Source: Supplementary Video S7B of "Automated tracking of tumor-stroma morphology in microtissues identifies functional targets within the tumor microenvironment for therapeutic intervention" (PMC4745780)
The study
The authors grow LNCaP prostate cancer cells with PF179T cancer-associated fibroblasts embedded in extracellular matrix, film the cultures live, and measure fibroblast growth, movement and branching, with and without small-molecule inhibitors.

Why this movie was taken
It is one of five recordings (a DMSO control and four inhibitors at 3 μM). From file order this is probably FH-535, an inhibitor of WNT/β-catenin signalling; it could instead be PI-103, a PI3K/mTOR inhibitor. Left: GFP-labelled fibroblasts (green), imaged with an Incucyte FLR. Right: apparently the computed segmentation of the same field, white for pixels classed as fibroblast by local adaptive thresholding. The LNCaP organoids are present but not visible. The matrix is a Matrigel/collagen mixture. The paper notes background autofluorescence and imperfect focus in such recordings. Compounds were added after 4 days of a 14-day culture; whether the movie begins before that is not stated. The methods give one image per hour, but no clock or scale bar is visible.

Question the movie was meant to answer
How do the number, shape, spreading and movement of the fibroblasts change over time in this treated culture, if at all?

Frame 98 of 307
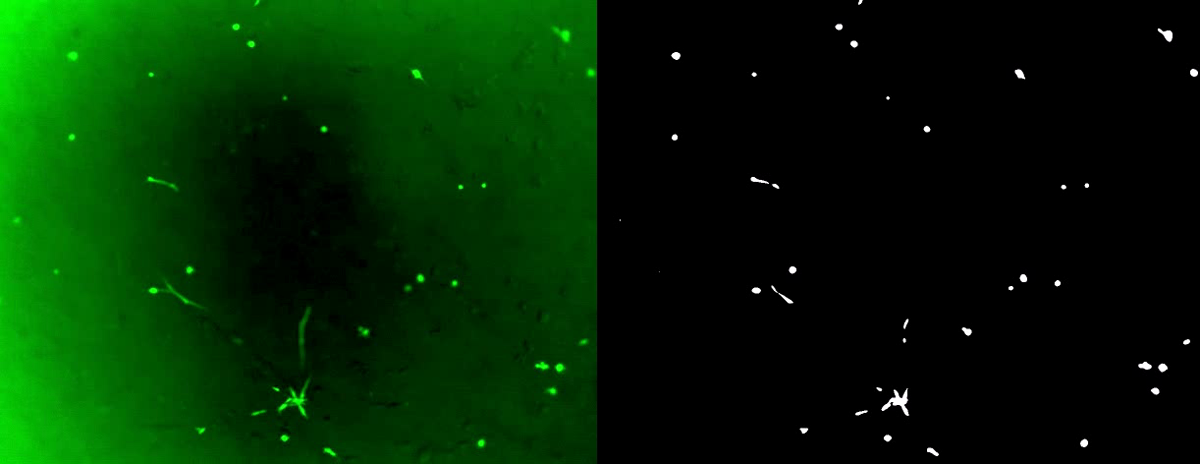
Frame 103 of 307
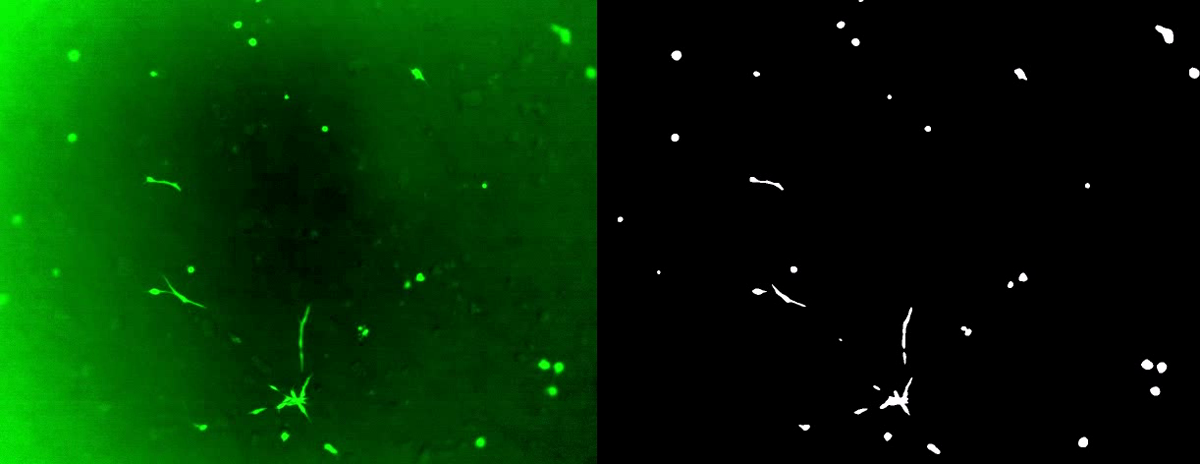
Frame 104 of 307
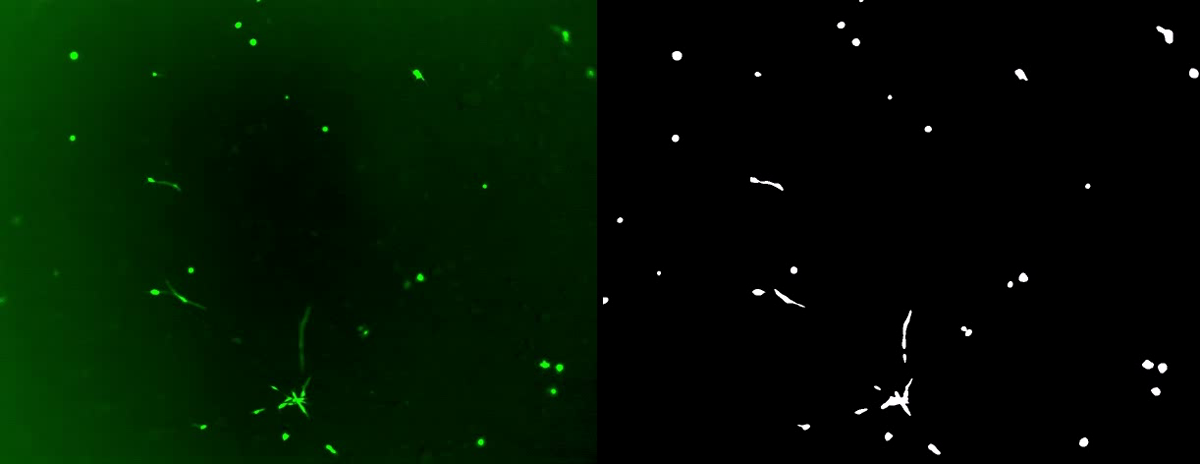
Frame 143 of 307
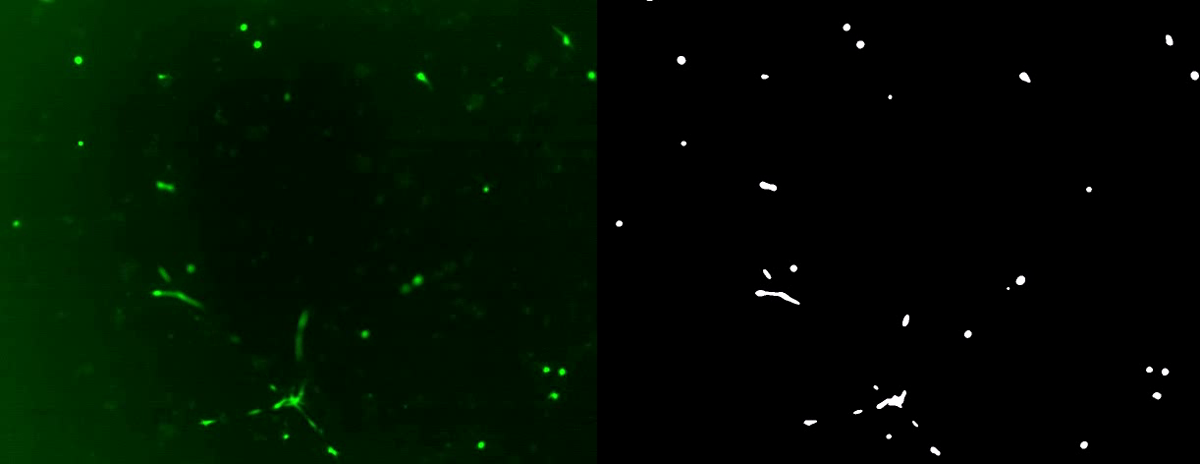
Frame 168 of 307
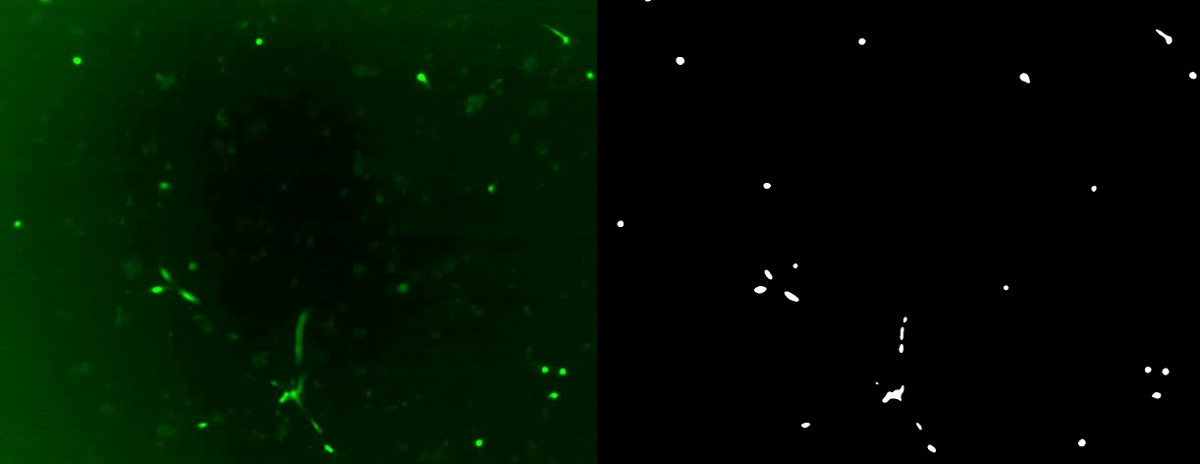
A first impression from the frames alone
Lost fibroblasts leave dim bodies that stay in place to the end and join the population called lobed clusters. In the close-ups, several sites where a bright fibroblast disappears keep a dim, stationary body. The plump cell (lost at 98), the trio's round cell (faded by about 193), its oval partner (lost by 217), the short spindle (dimmed between 219 and 228) and the left-edge cell (bright at 228, a patch at 237, lumpy by 245) each have a faint body at the same place, allowing for shared drift, still present at 307. The notes describe loss as GFP leakage and the lobed bodies as probable LNCaP organoids. Some may instead be fibroblast corpses that keep fixed or autofluorescent material because nothing clears them. LNCaP cells engulfing the debris is a more speculative alternative. Size comparisons of 'organoids' between treatments would then mix two populations.

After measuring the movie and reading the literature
Dim bodies remain where glowing fibroblasts vanish
At 19 of 34 places where a glowing fibroblast was lost in the middle and late part of this probably drug-treated culture, a faint body lay at the same spot at the end of the film, far more often than chance, but whether these bodies are corpses was not tested with any marker.

No viability dye, tumour marker or second colour exists for this movie, so what follows establishes where dim bodies lie, not what they are.

The observation holds. All five cells named by the first reader leave a body that lasts to the end. Four of the five lose most of their brightness in a single frame, for example the plump cell from 215 to 30 at frames 97-98 while two surviving cells barely change; the oval cell takes about three frames. The plump residue keeps the cell's outline and tilt for about 100 frames; the round, oval and edge residues change shape.

Across the field, 19 of 34 loss sites in frames 90-270 have a late body within 5 pixels (56%, against 7% at shifted sites), so 15 do not. A poorer automatic registration of the same movie weakened this to 52% against 30%, and removed the excess before frame 97. The late result is firm and the early one is not.

Most dim bodies have another origin. Only 33 of 225 late bodies lie near a loss site after frame 90, and 109 lie where no fibroblast was ever segmented. Organoids in the control-like movie and in Figure 5A are also faintly green. At the end the two groups match in size and peak brightness. From frame 201 their peaks rise differently (2.2-fold at loss sites, 3.0-fold elsewhere, p=0.003), but their integrated signal does not differ significantly (p=0.065).

I think most of the late residues are dead fibroblasts that lost their GFP and stayed in the gel. The source paper reports that FH-535 and PI-103 kill these fibroblasts. Membrane failure, the nature of the remaining light and lack of clearance are inferences. The main rival, a neighbouring organoid unmasked when the fibroblast's glare goes, is probably right at some sites, and could not be tested directly because dim bodies are hardly visible before about frame 130. Engulfment by LNCaP cells is untested.

The drug is not shown to matter. A short-term residue appears in all four other movies, including the control-like one, and before frame 97. A residue lasting to the end appears in two of three testable movies; the control-like s010 has 0 of 18.

The proposed consequence is narrower than first stated. Organoid growth in Figure 6A comes from phase contrast after masking green-segmented fibroblasts, so GFP-dark corpses could be counted there. Nobody has measured how many. Supplementary Figure S9B, which concerns the endpoint morphometry, was not opened. Leaking GFP and lasting corpses are ordinary biology; only the counted mixing is new here.

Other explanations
1. The fibroblast sat on or beside an organoid that became visible when its glare went: about 22% as the main explanation, likely at some sites. For: the paper shows CAFs contacting organoids; end size and peak do not differ; flux history does not differ significantly; the edge residue has a new shape. Against: the plump residue's outline (1 cell); 50% of 12 losses in 200-270 have a peak within 3 px vs 2% by chance.
2. Living fibroblast that lost focus, moved or fell below the threshold: about 10%. For: the loss definition allows it, particularly in the control and before frame 97. Against: one-frame drops in 4 of 5 traced cells.
3. LNCaP cells engulf the debris: under 5%, untested; nothing in one colour supports it.
4. Chance overlap, drift or display scaling: rejected as the main cause by local shifts and by two stable neighbours, though scaling exaggerates the late appearance of all dim bodies and the result weakens with poor registration.
5. Green caspase reagent: mentioned in the Methods; Figure S6 describes it as a separate assay. Unlikely for this file, not excluded.

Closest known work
Nearest paper opened: PMC4745780, the source, the only one opened. Same: fibroblast killing by the same compounds in the same cultures. Left as new: counts showing that loss sites keep a dim body, and that these bodies end with the same size and peak as bodies with no fibroblast history. Seen only as search abstracts, not opened: PMC6345847 (timing of single-cell death from fluorescence traces; arrays with death markers, no gel residue); PMC5037737 (CAFs lost over time in prostate spheroids; fate not given in the abstract); PMC7864402 (non-professional engulfment of dead cells); PMC6092379 (stress raises autofluorescence, in bacteria). From general knowledge, untested here: dying cells leak soluble GFP, and corpses persist without phagocytes. No claim of absence from the literature is made.

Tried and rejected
Automatic frame-by-frame registration of the main movie failed at frames 264-267 (jump of 10 px); its weaker results (after 97: 52% vs 30%; before: no excess) are reported, and block registration was preferred. Early local drift in the upper left differs from the field by up to about 10 px, so early coincidence is insecure. Growth differences between bodies chosen at the end were not used, because of selection; repeated with selection at frame 201: peak p=0.003, flux p=0.065. Autoscaling as the cause of the plump cell's loss: rejected with two surviving cells. s010 gave 0 of 18 lasting residues; this counts against repetition there, although bright networks and matrix movement make the test weak. Literature searches gave no direct match; no result was opened.

